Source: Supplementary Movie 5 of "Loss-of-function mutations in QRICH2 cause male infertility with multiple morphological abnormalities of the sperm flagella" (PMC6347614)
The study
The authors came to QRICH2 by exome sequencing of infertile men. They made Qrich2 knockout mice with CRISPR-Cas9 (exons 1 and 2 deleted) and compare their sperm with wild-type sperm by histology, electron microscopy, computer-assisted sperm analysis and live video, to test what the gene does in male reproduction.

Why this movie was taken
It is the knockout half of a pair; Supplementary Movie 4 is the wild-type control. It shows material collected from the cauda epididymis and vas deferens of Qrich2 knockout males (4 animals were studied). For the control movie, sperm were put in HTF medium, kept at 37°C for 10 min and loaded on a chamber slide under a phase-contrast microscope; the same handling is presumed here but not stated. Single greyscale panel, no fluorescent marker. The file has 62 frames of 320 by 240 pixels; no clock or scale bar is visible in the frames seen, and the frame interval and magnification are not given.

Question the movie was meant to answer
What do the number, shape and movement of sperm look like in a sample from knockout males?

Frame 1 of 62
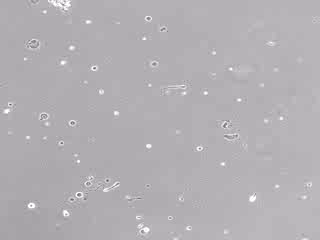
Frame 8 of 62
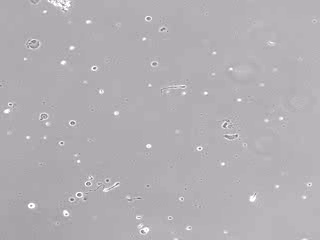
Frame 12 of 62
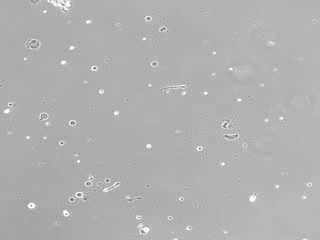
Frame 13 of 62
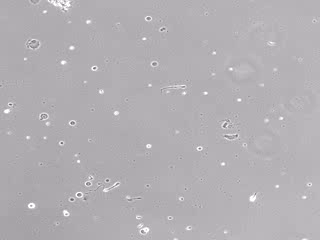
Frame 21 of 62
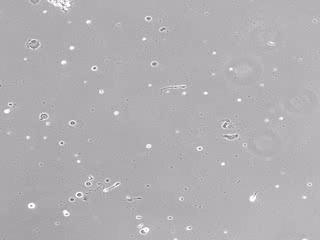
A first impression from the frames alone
Very few candidate sperm and no recognisable full-length sperm at the storage site. Only about four or five bodies are elongated enough to be sperm, and none shows a resolved hooked head with a full tail, against at least forty elongated bodies noted in the wild-type field. Together with short, kinked or stubby outlines, this suggests two linked defects: germ cells lost before storage, and failed tail building or maintenance in those that arrive. Dilution is not stated and thin principal pieces resolve poorly, so number and tail length remain inference.

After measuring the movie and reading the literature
Few sperm, none clearly full-length, in Qrich2 knockout
One knockout field from the sperm-storage duct holds only about five motionless sperm-like bodies among some seventy mostly round objects, and no long in-focus tail was found; the paper itself already reports and counts both the shortage and the tail defects.

Normal mouse sperm have a hooked head and a tail over 100 micrometres long and fill the cauda epididymis (established knowledge). The question was whether this knockout movie shows few sperm, none full-length, and therefore two linked defects. It is one field, with no scale or known dilution, so true concentration and absolute tail length cannot be tested.

The shortage is there. The same segmentation finds 6 elongated objects among 65-71 in the knockout field and 36-47 among 129-144 in the paired wild-type field, and other thresholds agree. By eye there are about five candidates: three rods, a kidney-shaped body and a blob with a stub. None of seven boxes placed on such bodies moved by more than a twentieth of a pixel, while the wild-type field beats.

The tail claim is weaker. Isolated wild-type bodies measure only about 17 pixels, and the knockout rods about 17, 22 and 28, so visible length does not separate the genotypes. Two thin filaments of 22-24 pixels do resolve in the knockout. A whole-field search then asked whether a long tail was overlooked. It recovered 15-20 of 20 synthetic tails at contrast 8 or more, but far fewer at contrast 3; in the real field it found one chain of 48 pixels at the loosest setting, a filament joined to its neighbours, and none at the other two. Clear long tails are thus probably absent; faint or defocused ones are not excluded, and the search missed one faint real filament. Whole tails are plain in Movies 6 and 7, made with other optics.

The paper already answers both points with better data. Concentration falls about fourfold and motility from 73% to 6% in four animals per genotype. Cauda sections show few heads and many round bodies, nearly all sperm are abnormal, and electron microscopy and smears show short, coiled or absent flagella. Flagella are already lacking in the testis, which favours failed building over breakage.

'Germ cells lost before storage' remains inference. Testis weight is unchanged and epididymis weight about halved, which fits, but an emptier duct also weighs less. Neither movie nor paper locates the loss, and the Methods give no dilution.

Few short-tailed sperm, sometimes with cell debris, is a familiar picture in knockouts such as Lrrc46 and Spag17. Verdict: a real difference in one field pair, already reported in the source paper.

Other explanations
(1) Dilution or choice of field makes this clip sparse. For: the movie ratio (about 1/6 to 1/8) is steeper than CASA (about 1/4). Against: four-animal CASA and histology agree in direction. As main cause: 0.1. (2) Long tails present but unresolved. For: paired WT bodies also measure only 17 px; injected tails of contrast 3 are mostly missed; the faint real filament was missed by the search. Against: injected tails of contrast >=8 are recovered in 15-20 of 20 and KO shows none; SEM and smears show truncated tails. As full explanation: 0.05. (3) Some of the five bodies are debris or epithelial cells (kidney body, blob): likely for one or two; this would lower the count further. (4) Tails broken in handling. Against: already lacking in testis sections. 0.05. (5) Codec or focus artefact for the bodies: they stay in place across refresh frames; rejected.

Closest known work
Nearest: PMC6347614 (source, opened) - same mice, same claim, quantified; nothing in the finding is left as new except the unproved idea that count loss is a separate defect. PMC11006759 (Qrich2 KO follow-up, opened by keyword) - same gene and flagellar/motility phenotype; differs in glutamine and tubulin glutamylation mechanism. PMC9369233 (Lrrc46 KO, opened by keyword) - same pair of reduced cauda count and short/coiled/absent flagella, apoptotic bodies in cauda; different gene. PMC5979577 (Spag17 KO, opened by keyword) - few immotile short-tailed sperm and cell debris in cauda; different gene, more severe, head defects. PMC6527607 (opened) - correction, no data. PMC10437088 and PMC8103034 - search listings only.

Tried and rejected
Body length as evidence of short KO tails: came out against. Hand-traced filament contrast: wrong sign from misplaced trace, replaced by minimum-cost paths with a background null. Ridge map: dominated by particle halos. First long-line detector: missed the visible kinked filament and scored injected tails by a more lenient rule than real ones, so replaced; second version scores both alike and recovers most injected tails of contrast >=8. Motion, duplicated frames and drift of the elongated bodies checked: none.

